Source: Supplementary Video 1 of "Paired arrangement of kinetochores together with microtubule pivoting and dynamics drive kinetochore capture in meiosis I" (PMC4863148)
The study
The authors film living fission yeast (Schizosaccharomyces pombe) zygotes at the onset of meiosis I and combine this with a stochastic model to ask how spindle microtubules, which grow from the spindle pole bodies, find kinetochores, the protein complexes that link chromosomes to microtubules.

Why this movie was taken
It shows kinetochore behaviour in one zygote; no drug treatment is mentioned. Tubulin marks microtubules and Ndc80 marks kinetochores. Colours are unsure: the legend calls both tubulin-mCherry and Ndc80-GFP green, Figure 1 uses magenta tubulin and green Ndc80, but the strain listed and the look of the frames suggest green tubulin (GFP) and magenta Ndc80 (tdTomato). White means overlap. Single panel, spinning-disc microscopy, probably maximum projections of z-stacks. One frame every 3.45 s; the printed clock runs from -17.25 s to 472.65 s. Scale bar 1 µm.

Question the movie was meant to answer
How do the kinetochores move relative to one another and to the microtubules and spindle pole bodies over time?

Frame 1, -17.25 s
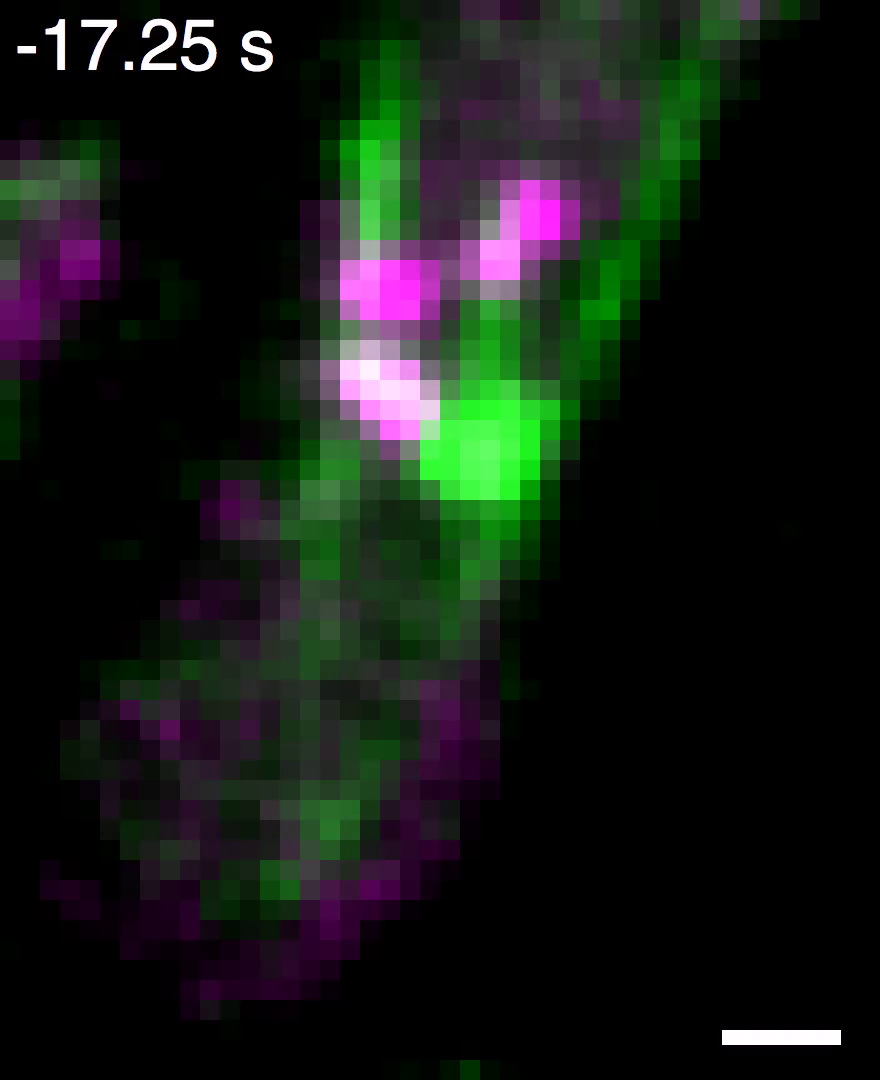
This fission yeast zygote is entering meiosis I, when its chromosomes must be brought under the control of the spindle. From other work, telomeres rather than centromeres gather at the spindle pole body (SPB) during meiotic prophase, leaving kinetochores away from it. The outer kinetochore, including Ndc80, then reassembles. Three paired homologues carry six kinetochore units, since sister kinetochores normally act together. Microtubules growing and shrinking from the SPBs inside the intact nucleus must find them, and captured kinetochores are normally drawn poleward. The experiment asks how this search works, and how kinetochores move relative to one another and to the poles.

At this point the kinetochores are still dispersed. Tubulin is concentrated in one compact mass about 1 µm across, probably the SPBs with a very short spindle or microtubule aster, because two poles cannot be resolved. Ndc80 forms three main clusters on one side of it: one about 1 µm away and overlapping tubulin, and two about 1.5–2 µm away. Some clusters probably contain several kinetochores. A faint tubulin extension runs from the mass toward the farthest, elongated cluster, so contact may already exist, but overlap in projection cannot prove capture. Tubulin along the cell's sides is probably cytoplasmic rather than spindle microtubules.

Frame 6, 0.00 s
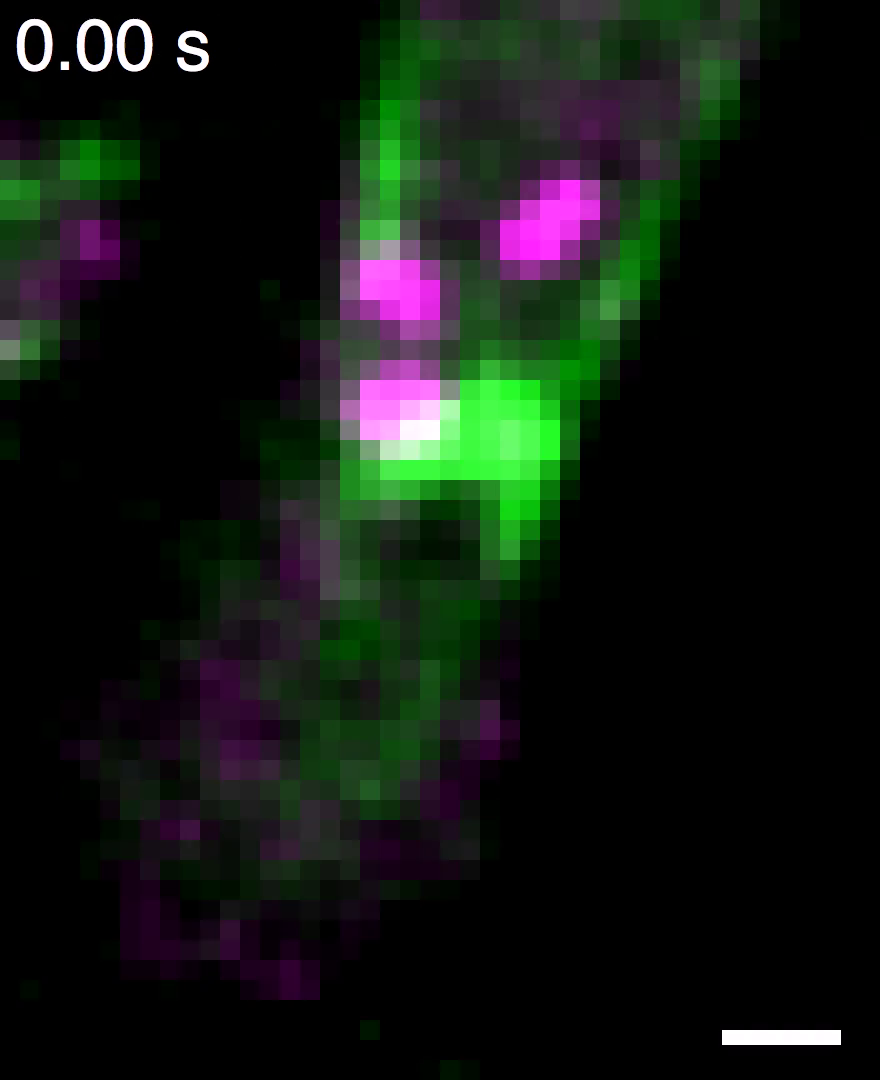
The microtubule array is exploring nuclear space, losing one projection as it builds another. The tubulin extension that pointed at the farthest Ndc80 cluster still reached its edge at -13.80 s, was shorter by -10.35 s and had almost gone by -3.45 s. This probably reflects microtubule catastrophe and shrinkage, although tilting of the array could contribute. The cluster did not follow it inward; it even sits slightly farther out, so the contact suggested earlier did not produce a lasting, pulling attachment.

From about -6.90 s, tubulin instead spreads sideways from the main mass to the cluster nearest it, where overlap with Ndc80 becomes bright. Microtubules have probably grown along or past these kinetochores, making a side-on capture plausible. The cluster has moved too little to show poleward pulling, however, and the broader tubulin could also be a short spindle with poles beginning to separate. The middle cluster stays nearly in place, without a clear microtubule link to the mass.

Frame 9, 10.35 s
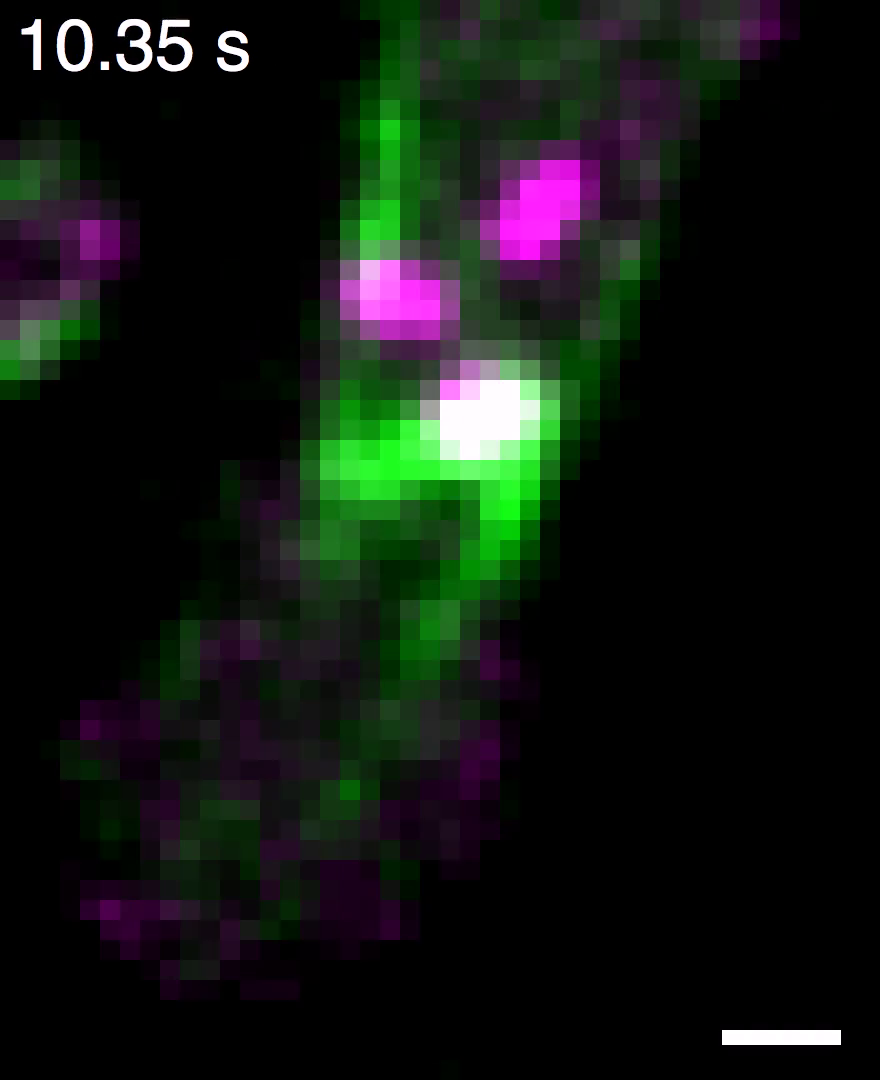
The microtubule array has now drawn in its first kinetochores. The nearest Ndc80 cluster moves steadily into the main tubulin mass, covering about 0.7 µm in 10.35 s (roughly 4 µm/min). It also moves relative to the other two clusters, which stay nearly in place, so this is directed transport rather than drift of the whole nucleus. That strengthens the side-on capture proposed earlier.

The tubulin arm does not shorten as the cluster moves inward; by 10.35 s it reaches past the place the kinetochores have left. The simplest reading is that they slid along the side of microtubules, probably carried by a minus-end-directed motor such as dynein or a kinesin-14. A single shrinking microtubule within the bundle could also have pulled them by its tip, hidden by its neighbours.

The middle cluster overlaps the side-running tubulin at its outer edge, but does not move poleward, so this overlap is probably with a cytoplasmic microtubule outside the nucleus.

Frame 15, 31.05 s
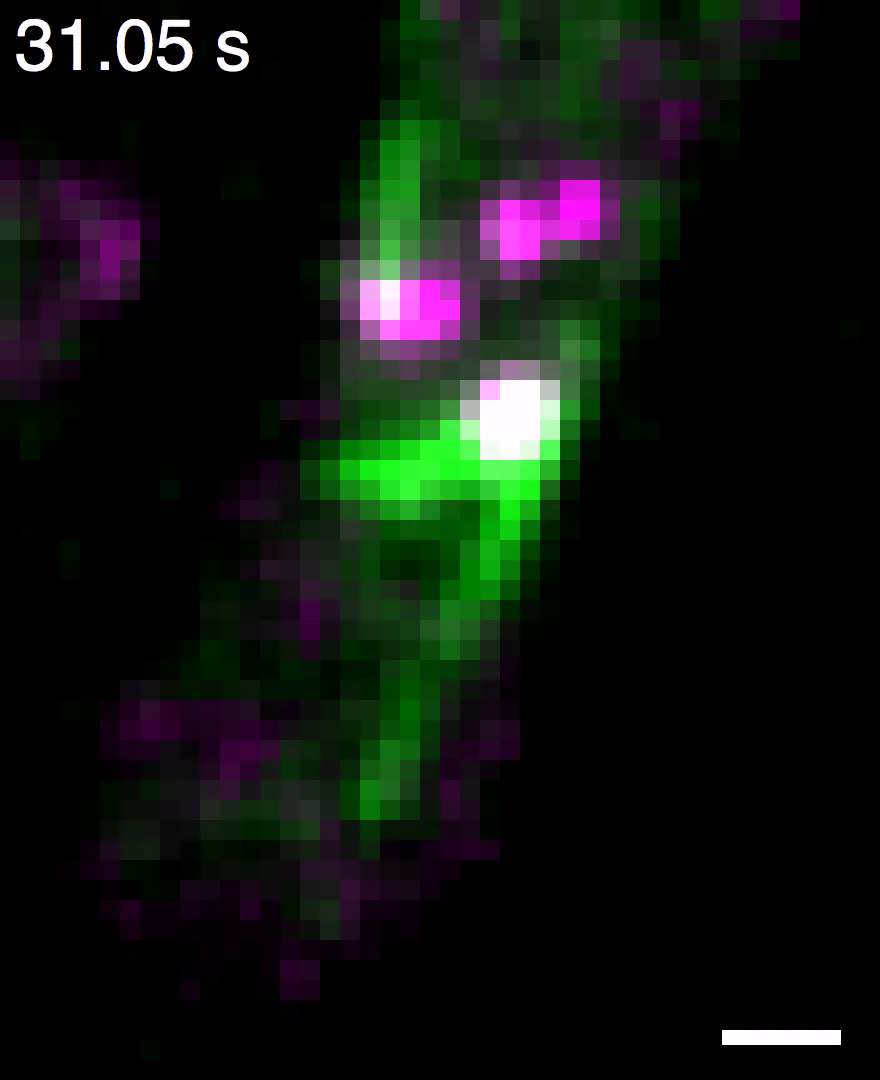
The captured kinetochores stay at the microtubule array while the search for the others continues. The Ndc80 cluster drawn in earlier remains overlapped with the main tubulin mass for the whole 20 s, which supports a lasting attachment rather than a brief contact. The tubulin arm beside it shortens by about half a micrometre between 17.25 and 24.15 s, then re-extends by 31.05 s without dislodging them. Dynamic instability of nuclear microtubules could explain this, though tilting would also foreshorten the arm. It passes poleward of the middle cluster, which stays about 1.2 µm from the mass.

The farthest cluster turns and resolves into two Ndc80 spots by 17.25 s, about 0.6 µm apart, confirming that it holds at least two kinetochore units. They blur together at times yet stay neighbours, as paired homologous kinetochores would, although Ndc80 cannot identify chromosomes. With no clear microtubule reaching them, thermal motion of tethered chromatin probably drives this jostling.

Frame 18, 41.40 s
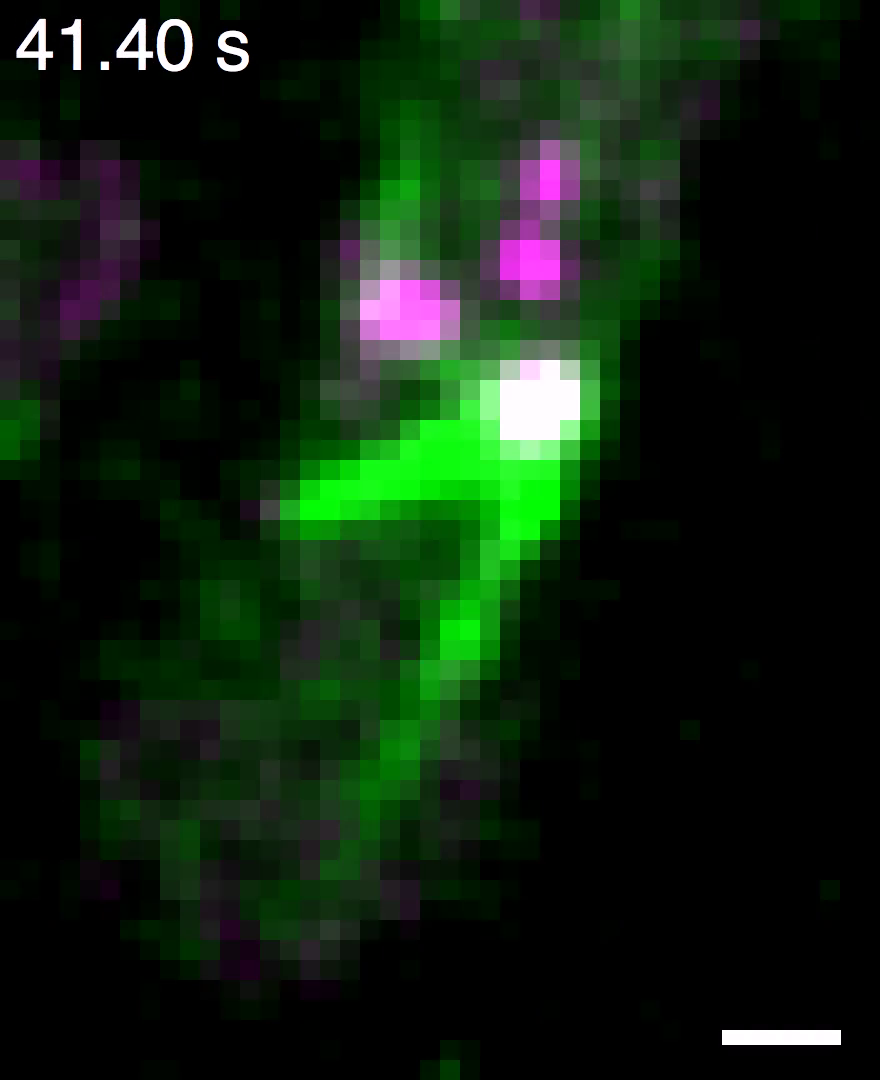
The microtubule array is now in a growth phase, but its longest arm reaches past the uncaptured kinetochores, not to them. The tubulin arm lengthens frame by frame from about 1.6 to 2.4 µm (roughly 5 µm/min), having already reached 2.1 µm at 37.95 s. Tubulin adding to microtubule plus ends would explain this. The arm also looks brighter at 41.40 s, but tubulin signal rises across the whole cell in that frame, so this says nothing about more microtubules joining the bundle. An elongating spindle with a second pole within the arm is possible, but no separate pole is visible. As the arm extends, the captured kinetochores shift about 0.25 µm the opposite way while the middle cluster stays put; the arm tip may be pushing against the nuclear envelope.

The distant Ndc80 pair swings, mostly by 34.50 s, until one kinetochore lies nearer the array and the other farther away. Their midpoint hardly moves, so this is reorientation rather than poleward transport. No clear microtubule reaches them, which still fits tethered thermal motion, but the nearer one is now only about 1.2 µm from the captured cluster, an easier target.

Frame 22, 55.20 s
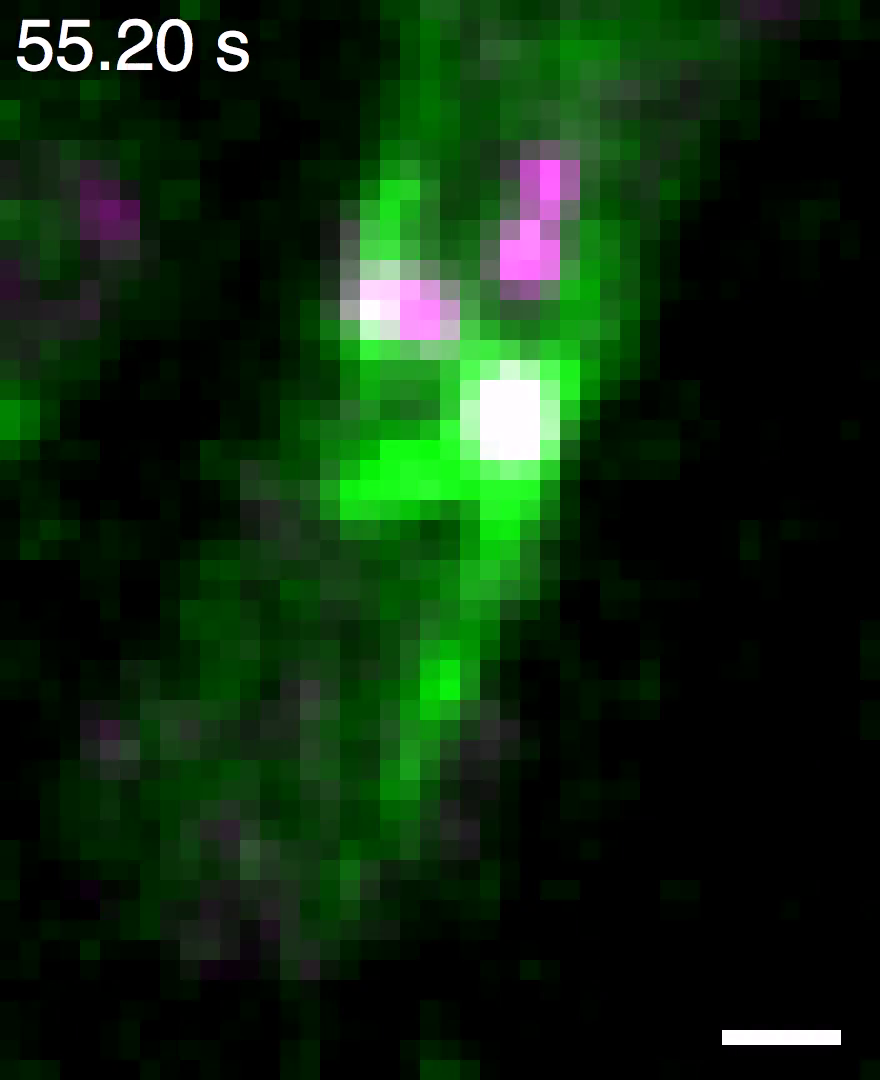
The long microtubule arm has switched from growth to shrinkage, while fainter tubulin appears on the side of the array where uncaptured kinetochores lie. The arm holds its length until 44.85 s, then shortens from about 2.35 to 1.65 µm by 55.20 s (roughly 4 µm/min), probably through plus-end depolymerisation. The captured kinetochores drift back about 0.3 µm toward the arm, mainly after 48.30 s, once its tip is already retreating. That order supports the earlier idea that the growing arm pushed the array away from the nuclear envelope, although rotation or tilting could contribute.

By 55.20 s, faint tubulin bridges the mass and the inner edge of the middle Ndc80 cluster, and another streak passes beside the distant pair. These may be new searching microtubules, but the second could be cytoplasmic. Neither target moves poleward: the middle cluster stays put, and the pair's nearer kinetochore ends slightly farther from the mass, mostly because the mass moved. Capture is therefore not established.

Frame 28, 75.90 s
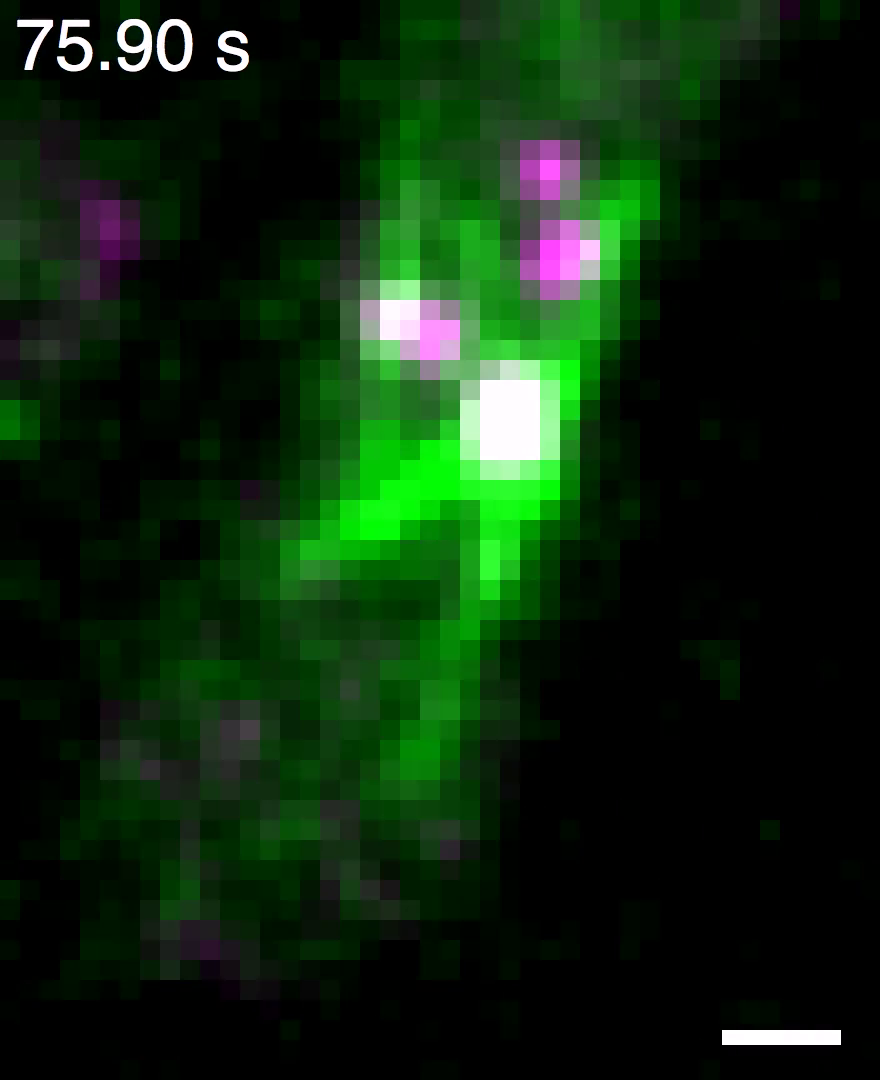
The array is now searching in several directions, and one microtubule has probably touched the distant kinetochore pair. The tubulin streak beside the pair, weak until about 65 s, strengthens and by 75.90 s runs from the mass to just beyond the pair, about 2.3 µm. That continuity makes an SPB-derived microtubule likelier than the cytoplasmic one considered earlier, though projection leaves both possible. The pair's nearer kinetochore shifts about 0.25 µm sideways to the streak and overlaps it from about 69 s, while its partner stays almost in place, so their spacing widens slightly from 0.6 to nearly 0.8 µm. Lateral binding could explain this, but so could thermal motion; neither kinetochore has moved poleward.

The long arm has regrown from about 1.65 to 2.2 µm while swinging away from the uncaptured kinetochores, consistent with plus-end rescue and pivoting about the SPB. Faint tubulin also projects between the two targets. The middle cluster tilts and lies only slightly closer to the mass, too little to establish capture.

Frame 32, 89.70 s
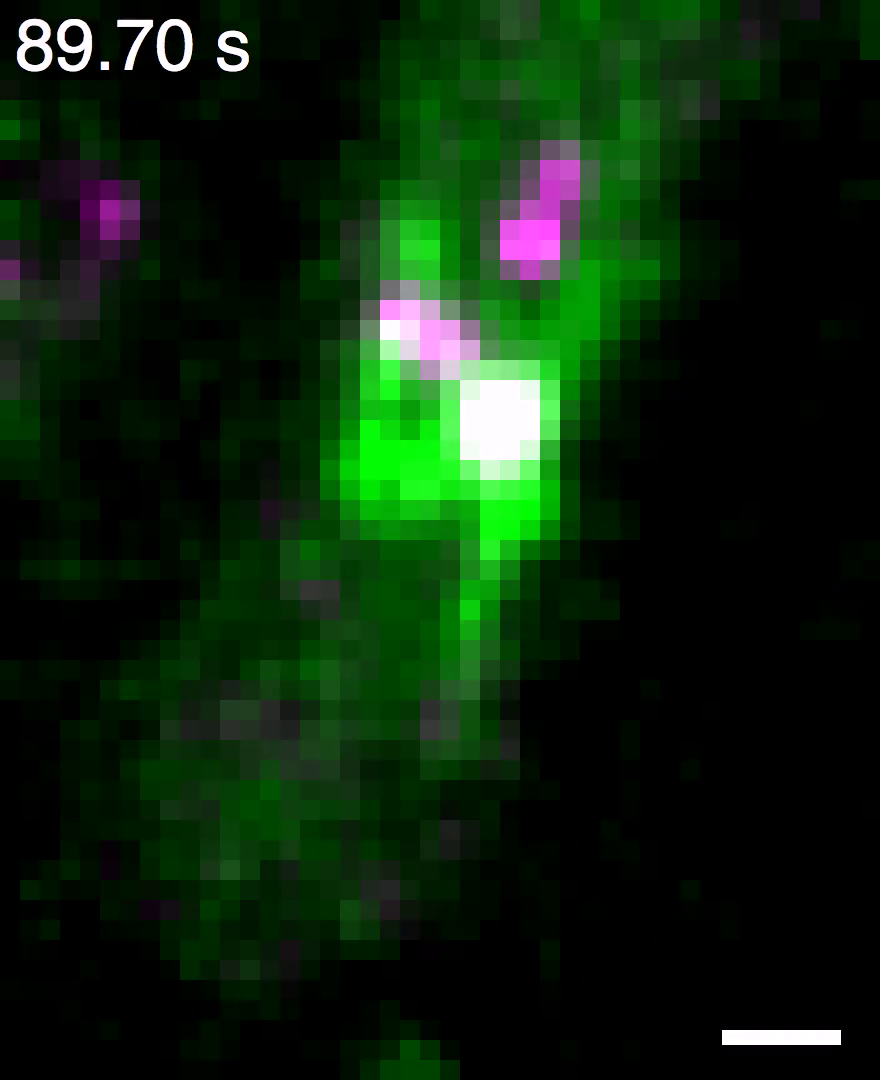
The search microtubules near the distant pair let go, while tubulin gathers around the middle kinetochores. The streak beside the distant pair fades and shortens by 79.35 s. The nearer kinetochore loses its overlap and ends about 0.25 µm to the other side, with its spacing from its partner back near 0.6 µm. Any lateral contact was therefore brief, and neither kinetochore moved poleward.

The long arm shortens from about 2.2 to 1.5 µm, mainly between 82.80 and 86.25 s, probably by catastrophe, although tilting could contribute. From 82.80 s, tubulin brightens between its outer part and the outer end of the middle cluster, forming a continuous link by 86.25 s. This may be a bent or pivoting nuclear microtubule, or a cytoplasmic one crossing in projection.

The middle cluster is now elongated, with two Ndc80 maxima at times, so it probably holds two kinetochores. Its inner end nearly touches the mass, but its net approach is only about 0.2 µm, half of it from movement of the mass, and it wavered on the way. Capture is plausible, but not shown.

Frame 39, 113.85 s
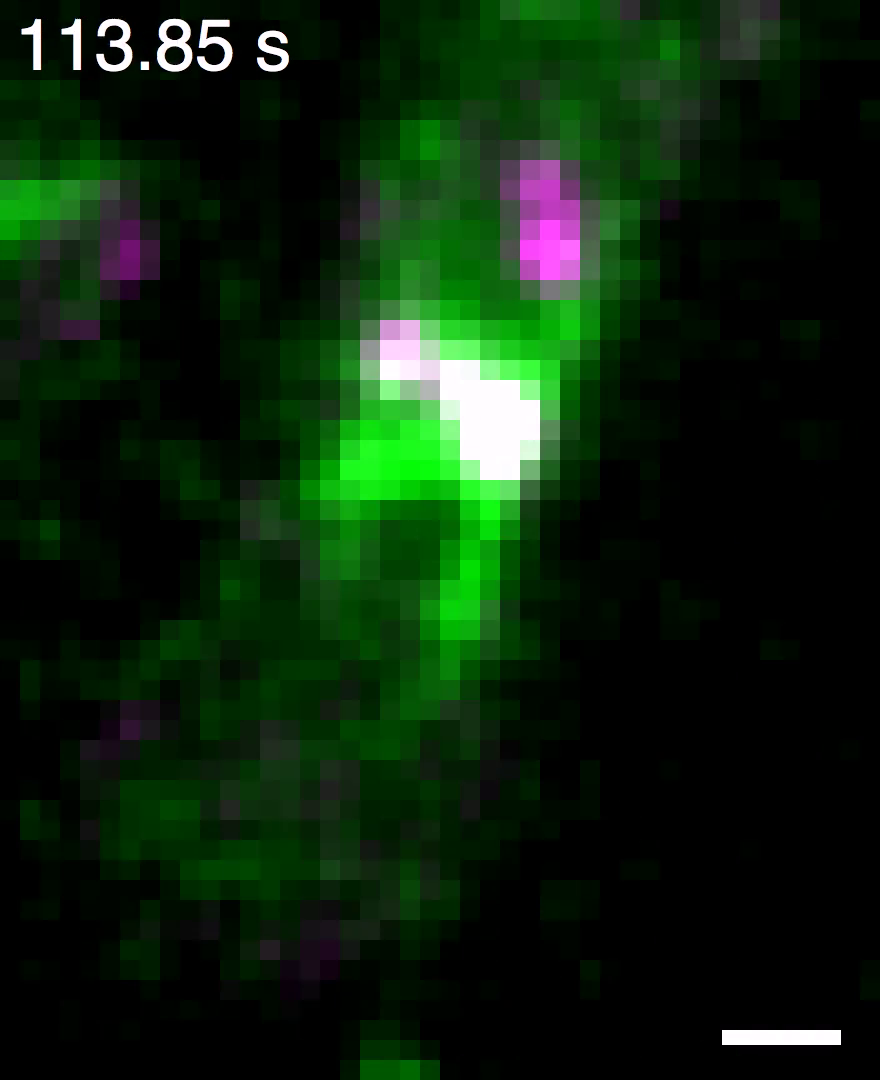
The middle kinetochores are now being brought under microtubule control, inner end first. Their inner Ndc80 end gains tubulin overlap from about 96 s and merges with the main mass by 110.40 s, staying merged at 113.85 s. The outer end remains distinct, about 1.1 µm from the mass centre, and approaches by less than 0.2 µm. One kinetochore has probably been captured, with its partner dragged or still held back by chromatin. The inner end closes only about 0.25 µm over 24 s, far slower than the first capture, and added tubulin accounts for some of the apparent merging, so end-on pulling and side-on sliding both remain possible.

The distant pair is not drawn in. A tubulin streak beside its nearer kinetochore recurs, sharpest at 106.95 s, and that kinetochore ends about 0.2 µm sideways toward it, still 1.5 µm from the mass. The streak roughly lines up with tubulin extending from the opposite side of the mass, which brightens late, so it could be a cytoplasmic microtubule along the cell's side rather than a nuclear one searching.

